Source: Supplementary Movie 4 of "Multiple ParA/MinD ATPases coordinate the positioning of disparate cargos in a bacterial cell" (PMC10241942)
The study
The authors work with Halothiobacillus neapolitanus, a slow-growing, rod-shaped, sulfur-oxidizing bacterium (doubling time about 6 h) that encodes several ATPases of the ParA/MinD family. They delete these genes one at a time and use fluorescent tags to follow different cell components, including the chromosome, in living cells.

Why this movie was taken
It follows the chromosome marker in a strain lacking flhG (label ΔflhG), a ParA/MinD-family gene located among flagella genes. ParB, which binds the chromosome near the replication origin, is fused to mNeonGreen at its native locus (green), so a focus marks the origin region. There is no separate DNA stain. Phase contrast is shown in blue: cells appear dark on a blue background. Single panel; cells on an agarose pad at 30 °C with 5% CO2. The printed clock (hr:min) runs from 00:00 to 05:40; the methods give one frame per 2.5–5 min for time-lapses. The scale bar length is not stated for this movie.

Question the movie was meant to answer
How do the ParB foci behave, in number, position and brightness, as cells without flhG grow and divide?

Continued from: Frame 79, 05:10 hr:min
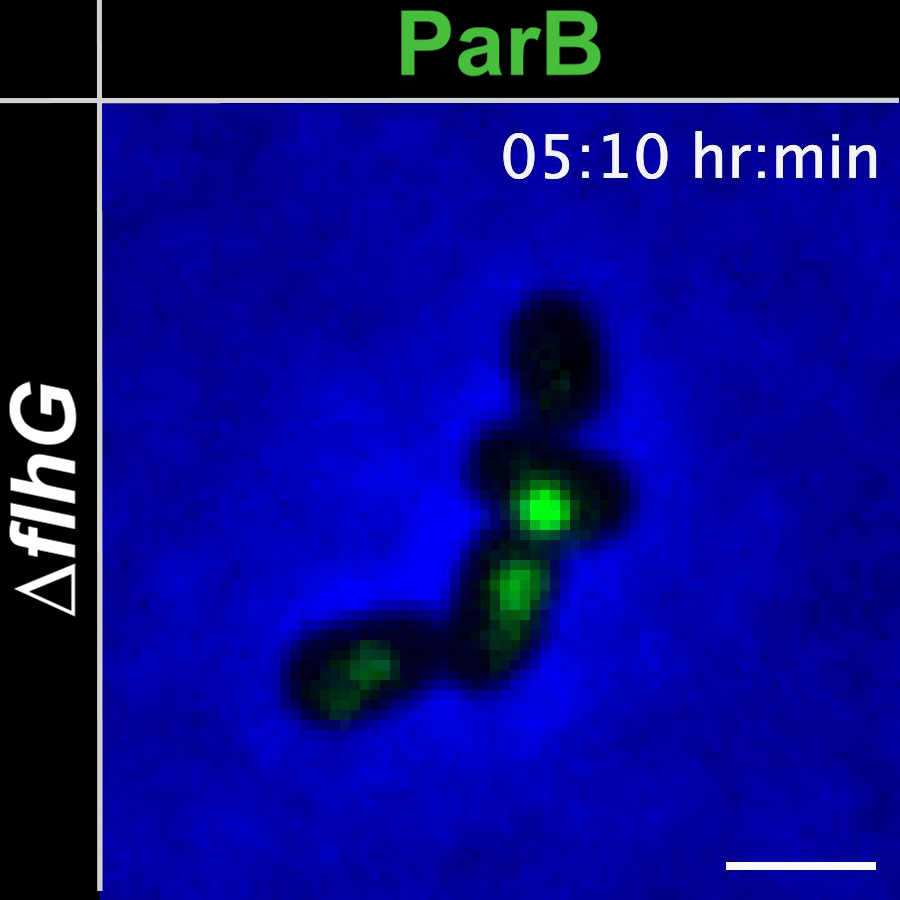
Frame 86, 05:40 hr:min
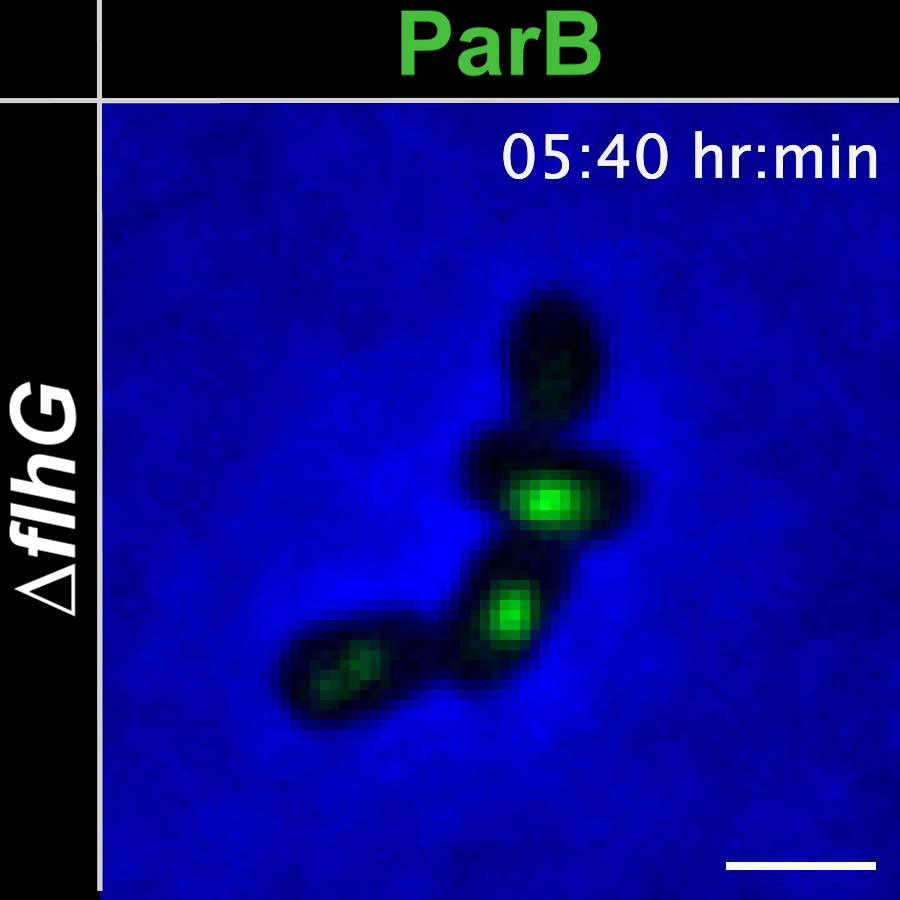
The empty outer daughter of the upper cell never gains a ParB focus. Its signal has stayed near background for about an hour since the cleft opened, so a brief fade or focal lapse is unlikely and lack of an origin remains the best reading, though DNA is unmarked. Its septal sibling keeps the bright cluster near mid-cell. The cluster stretches along that cell's long axis at 05:40, but earlier stretches collapsed, so this is not yet segregation.

In the inner lower half, ParB re-condenses by 05:15 into one focus nearer the constriction, then sits near the middle of that half, so the stretch at 05:10 was not lasting re-splitting. The outer half's ParB remains dim and changes shape from frame to frame, without two stable foci. It is spread over a wider area than before, and its total falls only modestly from 05:10, so looser packing at the origin or a tilted cell fits better than sudden loss of ParB.

The movie ends with ParB in three of four compartments: FlhG is not essential for origin separation. Whether its loss keeps some cells from making a second separable origin needs counts against wild type.

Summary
ParB-mNeonGreen marks each origin region. In other bacteria, ParA on the nucleoid moves ParB clusters apart; ParA is not labelled here. At 00:00 two sisters joined by a deep constriction each hold one focus. The lower sister's focus resolves by 00:20 and separates by 00:35. The two origins approach each other at 01:00, rebound by 01:05, and settle near the quarter positions by 02:10. A constriction forms between them (clear by 03:40), leaving one origin region in each half, though the halves are still joined at 05:40. The upper sister never resolves two lasting foci. Its cluster stretches, re-condenses and, from about 02:20 to 03:15, shuttles between the septal half and mid-cell or just beyond. After 03:15 it no longer crosses the forming waist; a faint outer ParB patch lasts from 03:25 to about 03:55 and is gone by 04:05. A cleft opens at the waist at 04:35–04:40, and the outer daughter stays near background through 05:40. One sister thus partitioned two origins; the other divided with a single cluster and apparently left one daughter without any.

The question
The movie answers this partly. Without FlhG, a ParB focus can split, separate and be positioned: the lower cell goes from one focus (00:00) to two (00:35, 01:00), one in each half by 02:55 and 04:25. These foci keep moving, as newly split wild-type foci do in a companion movie. The upper cell keeps one bright focus that is still actively moved, unlike the pole-bound cluster of a ΔparA cell, yet divides unequally (04:25, 05:40), so its outer daughter shows no focus. FlhG is therefore not essential for origin separation or movement. What the upper cell lacks is a second separable origin, which points to replication or sister separation more than to transport. Whether loss of FlhG causes this cannot be judged from one of two cells, and the absence of a focus does not prove the absence of DNA.

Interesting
First, the upper cell grows and divides without showing two origins, so constriction may not wait for origin duplication or separation. The wild-type cell in the companion movie splits its focus long before dividing. In *Bacillus subtilis* the related ATPase ParA (Soj) also regulates replication initiation [PMC7614844]; a similar link for FlhG is a guess. I am fairly sure of the unequal ParB, less sure that the daughter lacks DNA. A DNA stain, a second origin label, origin-to-terminus ratios and counts in wild type, ΔflhG and ΔparA would test this.

Second, the lone cluster shuttles while the paired origins hold rougher spacing. In a model of ParABS systems a second complex hinders oscillation [PMC6638844]. The movement is clear; the mechanism here is a guess. Imaging ParA with ParB at intervals of seconds, and ParA ATPase mutants, would test it.

Third, the outer lower half loses about half its ParB signal around 02:35–02:55, and from about 04:20 what remains is spread and shape-changing while its sibling stays compact. This could mean less ParB loaded, looser packing, early re-splitting, or a tilted cell; confidence is low. Z-stacks, total ParB per cell, and a fluorescent label inserted near the origin would separate these.

